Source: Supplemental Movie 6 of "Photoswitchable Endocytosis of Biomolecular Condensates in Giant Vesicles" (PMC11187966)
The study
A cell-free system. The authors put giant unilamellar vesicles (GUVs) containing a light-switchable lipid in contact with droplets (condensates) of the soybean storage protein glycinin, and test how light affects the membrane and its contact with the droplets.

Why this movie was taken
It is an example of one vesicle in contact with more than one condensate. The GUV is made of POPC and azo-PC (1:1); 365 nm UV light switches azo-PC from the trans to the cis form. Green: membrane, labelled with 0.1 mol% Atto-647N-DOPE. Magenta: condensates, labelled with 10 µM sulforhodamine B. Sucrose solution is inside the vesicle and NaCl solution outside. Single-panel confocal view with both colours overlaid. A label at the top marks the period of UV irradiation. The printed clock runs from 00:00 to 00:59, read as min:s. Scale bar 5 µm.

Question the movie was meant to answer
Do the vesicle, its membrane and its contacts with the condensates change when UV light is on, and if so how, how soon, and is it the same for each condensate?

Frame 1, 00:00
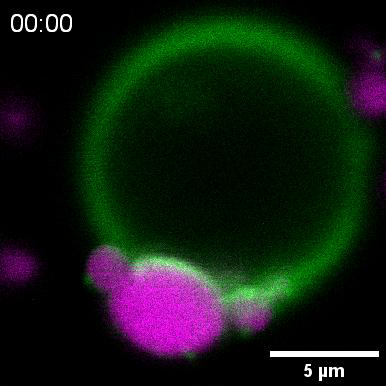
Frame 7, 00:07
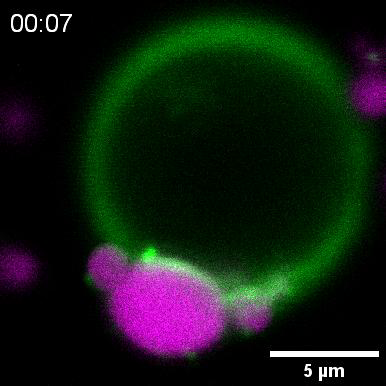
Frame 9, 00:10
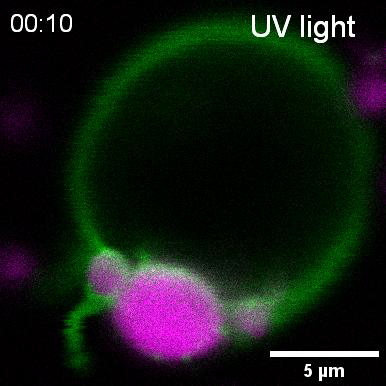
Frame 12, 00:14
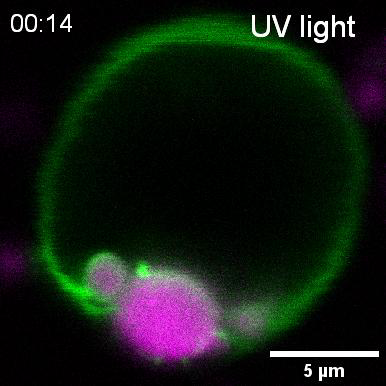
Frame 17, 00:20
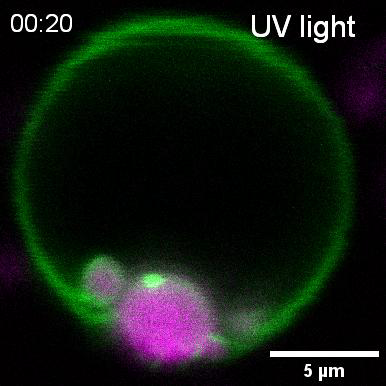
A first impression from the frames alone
A transient outward membrane tube or flap appears before the small condensate is wrapped. Frames: in the first UV-labelled frame a bright Atto-DOPE process projects outward below the small condensate. By 00:10 it bends and joins the cleft beside that condensate. At 00:11 it is replaced by a closed loop about 2 µm wide with a darker centre, while membrane gathers on the condensate's outer side. By 00:14 both are gone and a smooth flank passes outside the condensate. Established: azo-PC isomerisation adds bilayer area, and buds can be reabsorbed. Inference: the vesicle may first export spare area as an outward protrusion next to the adhesive droplet, then use that membrane to wrap it, so that engulfment passes through a tube or lamella instead of steady contact-line advance. The 'tube' could also be the cut edge of a thin double-bilayer flap sweeping round the droplet, with the loop as its open pocket.

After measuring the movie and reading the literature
Short-lived membrane fold beside a droplet being swallowed
In one artificial cell, as UV light expanded the membrane, a membrane process about 4 micrometres long briefly stuck out beside a small protein droplet and shortened to a loop while that droplet became covered within about four seconds; whether it helped to cover the droplet is not tested.

First, what could not be tested. One confocal plane and one event cannot tell a tube from a fold, cannot show what the loop encloses, and cannot follow membrane into the droplet's coat. The one test available, repetition, went against a general claim: the long process is in 0 of 5 other movies, and in 0 of the 2 (S3, S4) that show engulfment starting under UV.

When UV light reaches this vesicle, its membrane gains area. A bright process appears outside the small condensate in the first UV frame, where there was no membrane before. It is about 3.9 µm long and 0.7 µm wide and almost free of condensate dye. In frame 9 it joins the cleft between the droplets. In frame 10 a loop about 1.6 µm across, darker inside than at its rims, sits there instead.

Two details need correcting. From frame 11 two lines about 0.6-0.7 µm apart lie under the small droplet, in places until frame 35, so a trace may remain after 00:14. And the process is not shown to come before wrapping: signal on the cleft side of the droplet rises in the same frames, 8 and 9, while the left pole rises last, in frame 11. Some of the cleft signal may be the process itself.

Tube or flap? A nanotube of the radius implied by the paper should be much dimmer than the wall. The process is about 1.3 times the distant wall but only about 0.7-0.85 times the wall beside the droplet. This argues against a single nanotube, yet does not separate a double sheet from a wide tube. Out-of-focus membrane near the droplet from frame 9 suits a lobe, though it is nearly absent in frame 8, when the process is already present.

Looser relatives exist. S3 has patches and spikes on the droplet's outer face that brighten at UV but are dimly present before. S4 has a short lip. S5 has an outward pocket, but under blue light. S1, without condensates, shows waves and inward structures.

The paper shows this vesicle only before and late in UV (Fig. S2c) and describes inward tubes and adhesion. The nearest known result is outward budding and re-adsorption of azo-PC vesicles (PMC10625111). What is left as new is one such event beside a droplet being covered. Fast 3D imaging with a lumen dye would decide.

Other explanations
1) Thick outward tube or bud, then reabsorbed (about 25%). For: azo-PC GUVs bud outward and re-adsorb under UV (PMC10625111); nearly uniform width. Against: does not by itself account for the haze; the source paper reports inward tubes in these solutions and S1 shows inward structures.
2) Membrane already stuck to the condensate that spreads or unfolds under UV (about 13%). For: green spot on the droplet's left face before UV (peak 70), spots under the large droplet, dim patches on the S3 droplet before UV. Against: footprint empty before UV (0.35). Unfolding from a neighbouring plane is not excluded.
3) Unrelated lipid tubule that drifts in or leaves the plane and contributes nothing (about 10%). For: tip dims in frame 9; process gone one frame later. Against: it meets the cleft in frame 9 and a loop sits there in frame 10; onset matches the UV label.
4) Scan or display artefact (about 2%). Against: seen in two successive frames, almost magenta-free. Line scanning does distort the outline.

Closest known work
Nearest: PMC10625111 (passages opened). Same lab and lipid: UV causes outward budding and bud re-adsorption within seconds, buds a couple of micrometres in size. Left as new: one such transient process next to an adhering condensate while it becomes covered.
PMC11214096 (passages opened): nanotubes become double-membrane sheets at condensate interfaces. Differs: droplets inside GUVs, osmotic deflation, stable sheets.
PMC9899248 (passages opened): simulated droplet engulfment by axisymmetric and non-axisymmetric routes. Differs: nanoscale; no outward fold in the passages read.
PMC9354246 (passages opened): coacervates engulfed by liposomes within about 15 s. Differs: no outward fold in the passages read.
PMC10203268 and PMC6096984: abstract openings only, not opened.

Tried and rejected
Automatic angular profile of the S3 droplet failed (fitted centre wandered), so S3 is by eye only. Circle fits of the vesicle are rough (rim out of focus and partly off frame); no area budget is claimed. Droplet radius fits vary from 0.79 to 1.09 µm after frame 8; used only for angular order. Haze values from frame 12 on include the in-plane flank and are not used. The idea that 1.3 times wall brightness proves a double sheet was dropped, because the wall beside the droplet is brighter than the process. Bleed-through and membrane already in the footprint were rejected. Searches found no matching outward fold in titles and abstract openings.

